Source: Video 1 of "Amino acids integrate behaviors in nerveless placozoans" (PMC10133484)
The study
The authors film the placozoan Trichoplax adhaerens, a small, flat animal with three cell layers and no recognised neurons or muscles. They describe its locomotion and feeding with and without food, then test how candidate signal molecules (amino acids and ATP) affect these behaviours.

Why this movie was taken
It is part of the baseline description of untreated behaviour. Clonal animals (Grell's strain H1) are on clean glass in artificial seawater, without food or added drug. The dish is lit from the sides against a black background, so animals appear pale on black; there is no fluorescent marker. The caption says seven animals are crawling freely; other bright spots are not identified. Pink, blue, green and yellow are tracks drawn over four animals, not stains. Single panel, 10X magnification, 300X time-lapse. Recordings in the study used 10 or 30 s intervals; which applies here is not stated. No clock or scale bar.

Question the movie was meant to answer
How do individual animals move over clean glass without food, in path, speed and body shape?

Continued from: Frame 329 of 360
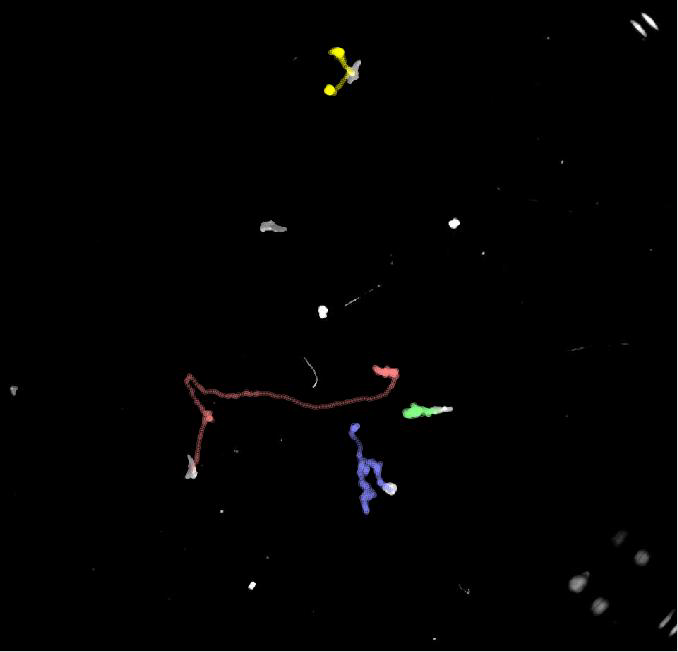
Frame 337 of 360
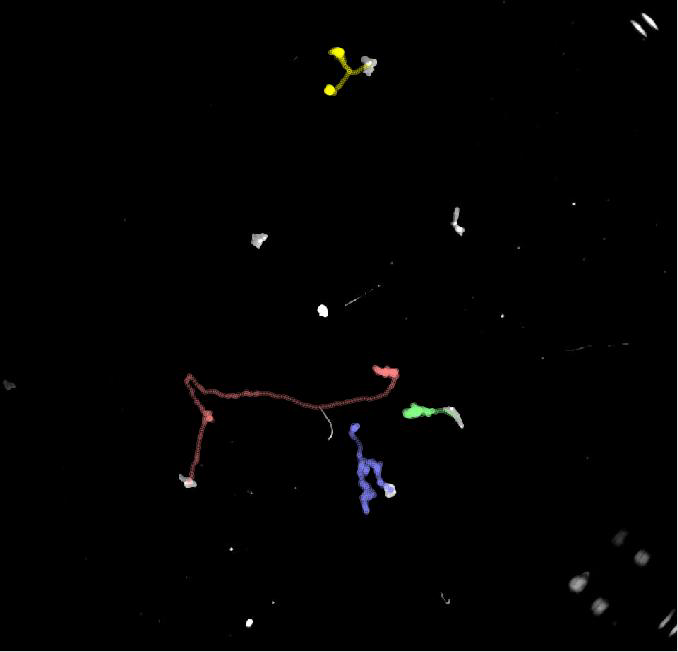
The green-tracked animal finally commits to leaving its long-held ground, correcting my frame 329 description of its process as still only a trial. From about frame 332 the extended end bends, and the body follows until, by frame 337, it lies as a curved strip beyond its old area. As in the earlier departures, cilia at the leading end probably steer while the pliable rear is drawn after them.

The yellow-tracked animal continues about one body length past its trail's bend onto glass it has not crossed, becoming multilobed. Residue following cannot explain this part, so a self-sustained ciliary bias is more likely.

The upper right animal, compact until about frame 332, opens within a few frames into a thin, bent plate almost in place, perhaps by relaxation or unfolding. Its left neighbour gathers toward its broad front and becomes compact. The pink-tracked animal creeps forward while shortening, then spreads across its path. The blue-tracked and central animals stay compact.

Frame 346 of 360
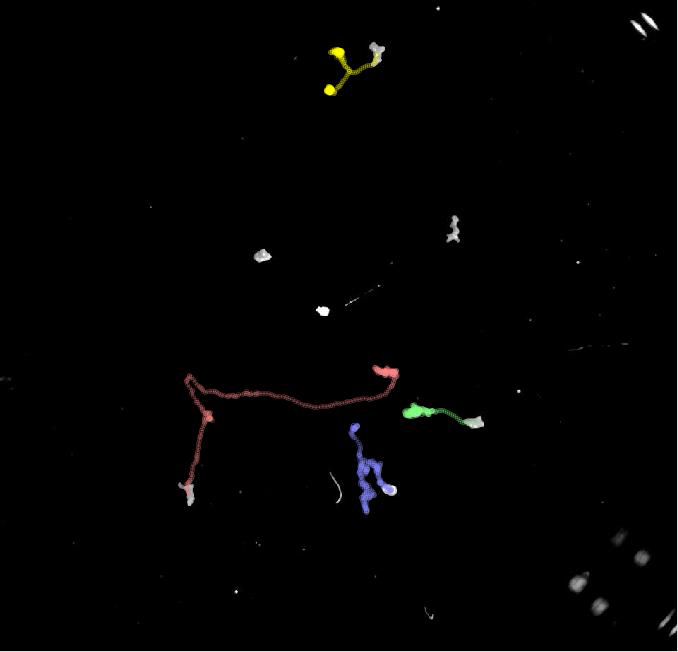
The upper left animal keeps gliding after rounding up, so stretching is not needed for travel, but its pace falls from roughly 0.13 to 0.08 body lengths per frame compared with its earlier run as a strip. It stays a compact plate with changing corners and glides about one body length, roughly toward the central animal. The cilia under it probably hold one bias while contraction reworks the edge, though a compact plate may have fewer cilia on the glass or less agreement among them; the central animal, compact and still, gives no sign of responding.

The green-tracked animal turns its departure into a run of about one body length. Its front bends sharply aside through about frame 341, but the body does not follow that bend: by frame 346 it has shortened behind a broad front and points nearer its original heading. My idea that the leading end steers is therefore only partly right; traction along the rest of the plate probably counts too.

The yellow-tracked animal curves as it advances over half a body length, lengthening behind a lobed front. The pink-tracked one sends a lobe forward from about frame 343 and realigns with its path, resuming slow travel. The upper right animal straightens from bent to three-armed to strip-like with little travel, and the blue-tracked one stays put.

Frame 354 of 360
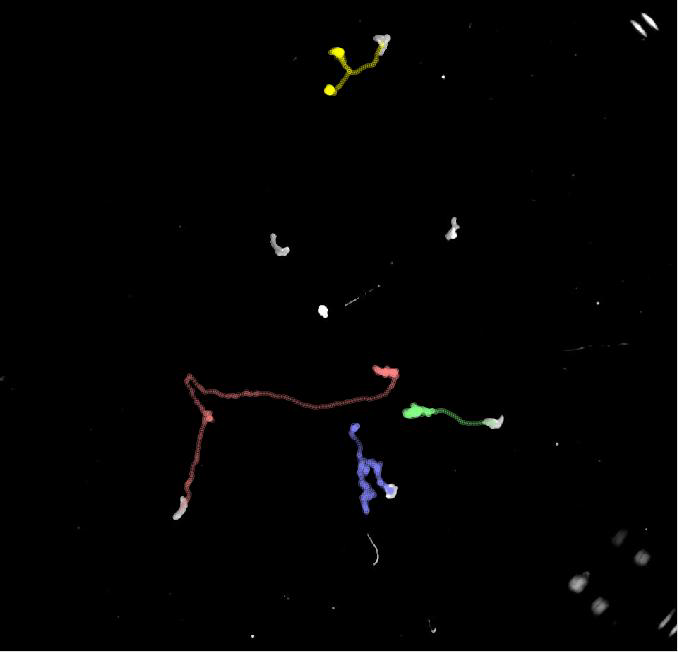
Four animals keep crawling at once. Three of them head within about 60 degrees of one another while the pink-tracked animal goes nearly the opposite way; this still fits ciliary bias arising separately within each body, but a weak cue acting on some of them cannot be excluded. The green-tracked animal gains about one body length on a straightened course. Its front draws to a point, then hooks sideways by frame 353 while the whole body holds its line, again suggesting that traction under the rest of the plate outweighs the leading end.

The pink-tracked animal shows traction and stretching working together: it bends, then lengthens into a strip along its path, gaining over half a body length and moving faster than when it lay across it. The yellow-tracked animal covers about half a body length while its front widens across its path.

The upper left animal travels about one body length but turns aside by about a right angle, so it stops closing on the central animal and its earlier approach was probably chance. It draws in its tapered rear by frame 351, then extends a lobe from its flank into a hook. The upper right animal shortens and brightens in place, probably contracting, while the blue-tracked and central animals stay compact.

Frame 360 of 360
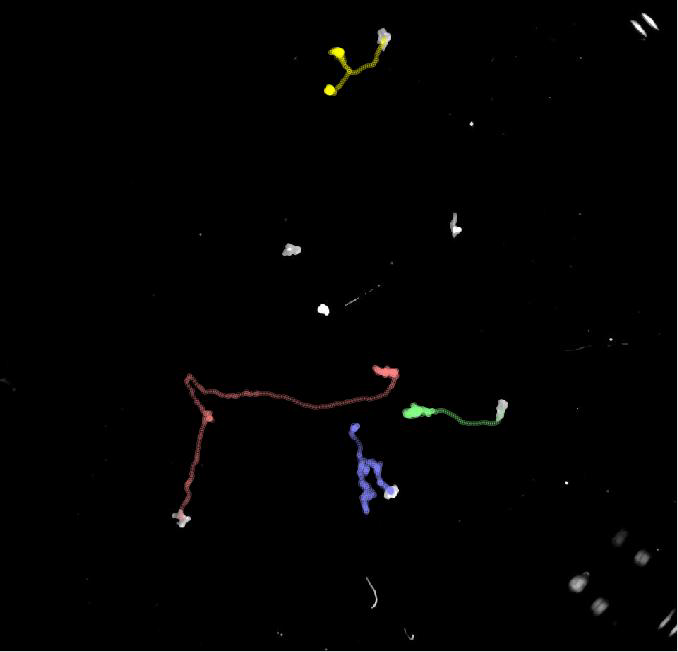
The green-tracked animal completes a turn of roughly a right angle, this time by following its hooked front. The side lobe lengthens from frame 355, the rear is drawn in through the corner, and by frame 360 the whole body lies as a strip on the new heading. This corrects my frame 354 reading: the leading end can capture the body, probably once enough cilia behind it adopt its direction.

The pink-tracked animal slows as its strip shortens into a four-lobed plate, as in its earlier stalls. The upper left animal closes its hook into a compact plate while gliding about half a body length. The yellow-tracked animal only creeps, the upper right one extends a narrow process in place, and the blue-tracked and central animals stay compact.

Across the movie, unfed clonal animals thus alternate individually between lingering and runs, with reversals and turns. Outline predicts travel partly: the fastest stretches come from strips aligned with their path, yet compact and broadside plates also move, and strips can stay in place. No visible shared cue explains this, so internally generated ciliary bias remains likeliest.

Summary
*Trichoplax* crawls as a headless plate. From other work, lower-epithelium cilia supply traction and can beat in any direction (PMC10089153); contraction and cell rearrangement probably reshape the body. Beating itself is not resolved here. All seven animals reshape repeatedly, but travel comes in separate individual runs. By frame 90 the blue-tracked animal has crawled about three body lengths; it backs up around frames 123–146, then wavers near its trail. The pink-tracked animal lingers, departs by about frame 157, crawls a long, gently bending path, retreats sharply by frame 261, stalls, and runs again from about frame 312. The yellow-tracked animal leaves around frame 168, pauses from about 184, and restarts around 320–325. The green-tracked animal mostly tests lobes until about frame 332, then departs and turns by frame 360. The upper left animal pivots, then glides after frame 320, while the central and upper right animals reshape almost in place. Ciliary bias arising separately within each body is the likeliest explanation, but hidden cues are not excluded.

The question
The movie answers partly. Paths are individual: local back-and-forth movement or pausing alternates with straight or curved runs, reversals and turns, without a common heading (frames 179, 235, 329, 360). Speed is intermittent: the pink-tracked animal covers about six body lengths between frames 179 and 235, while the central animal stays nearly put. Absolute speed cannot be given without a scale or known interval. Shape shifts among compact, lobed, strip-like and hooked forms, and predicts travel only in part: the pink-tracked animal tends to move faster when longer, and the fastest stretches are strips aligned with their path, but compact and broadside plates also travel. Frame 1 alone shows no movement. Seven animals, four of them tracked, in one recording cannot establish how common each pattern is.

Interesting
1. The pink-tracked animal crawls broadside to oblique (frames 221–246) at about 60% of its lengthwise pace (roughly 0.08 against 0.13 body lengths per frame), and the upper left animal shows a similar drop when it rounds up. The long axis therefore does not fix the direction of traction, but outline and traction seem linked. Agreement among cilia could stretch the body, or stretching could help them agree; larger animals are known to be less well ordered, which has been linked to shape changes (PMC10089153). I am confident of the pace difference, unsure of its cause. High-speed imaging of cilia, with cell tracking, would test it. In the study's magnesium movie (S5), animals almost stop travelling yet still change shape, so reshaping does not require travel.

2. The blue- and pink-tracked animals reverse without a visible U-turn (frames 123–146 and 246–269). Stroke reversal is plausible, since Trichoplax cilia were seen to reorient together and reverse within a second (PMC4558020), but it is not resolved here. Marking opposite edges would confirm which end leads, and ciliary imaging during calcium or peptide perturbation could test the switch.

3. Clonal animals differ in run timing, and long-quiet ones can depart (green-tracked, frame 332). This may reflect changing internal states or local glass differences. Ciliary arrest is one possible reason for staying put, but without food such pauses took only 2.6% of the time in other work (PMC4558020), so disagreeing strokes or turning on the spot seem likelier. The difference is clear here; its cause is uncertain. Repeatedly tracking the same animals, moved to fresh glass, would separate lasting individuality, chance switching and surface effects.

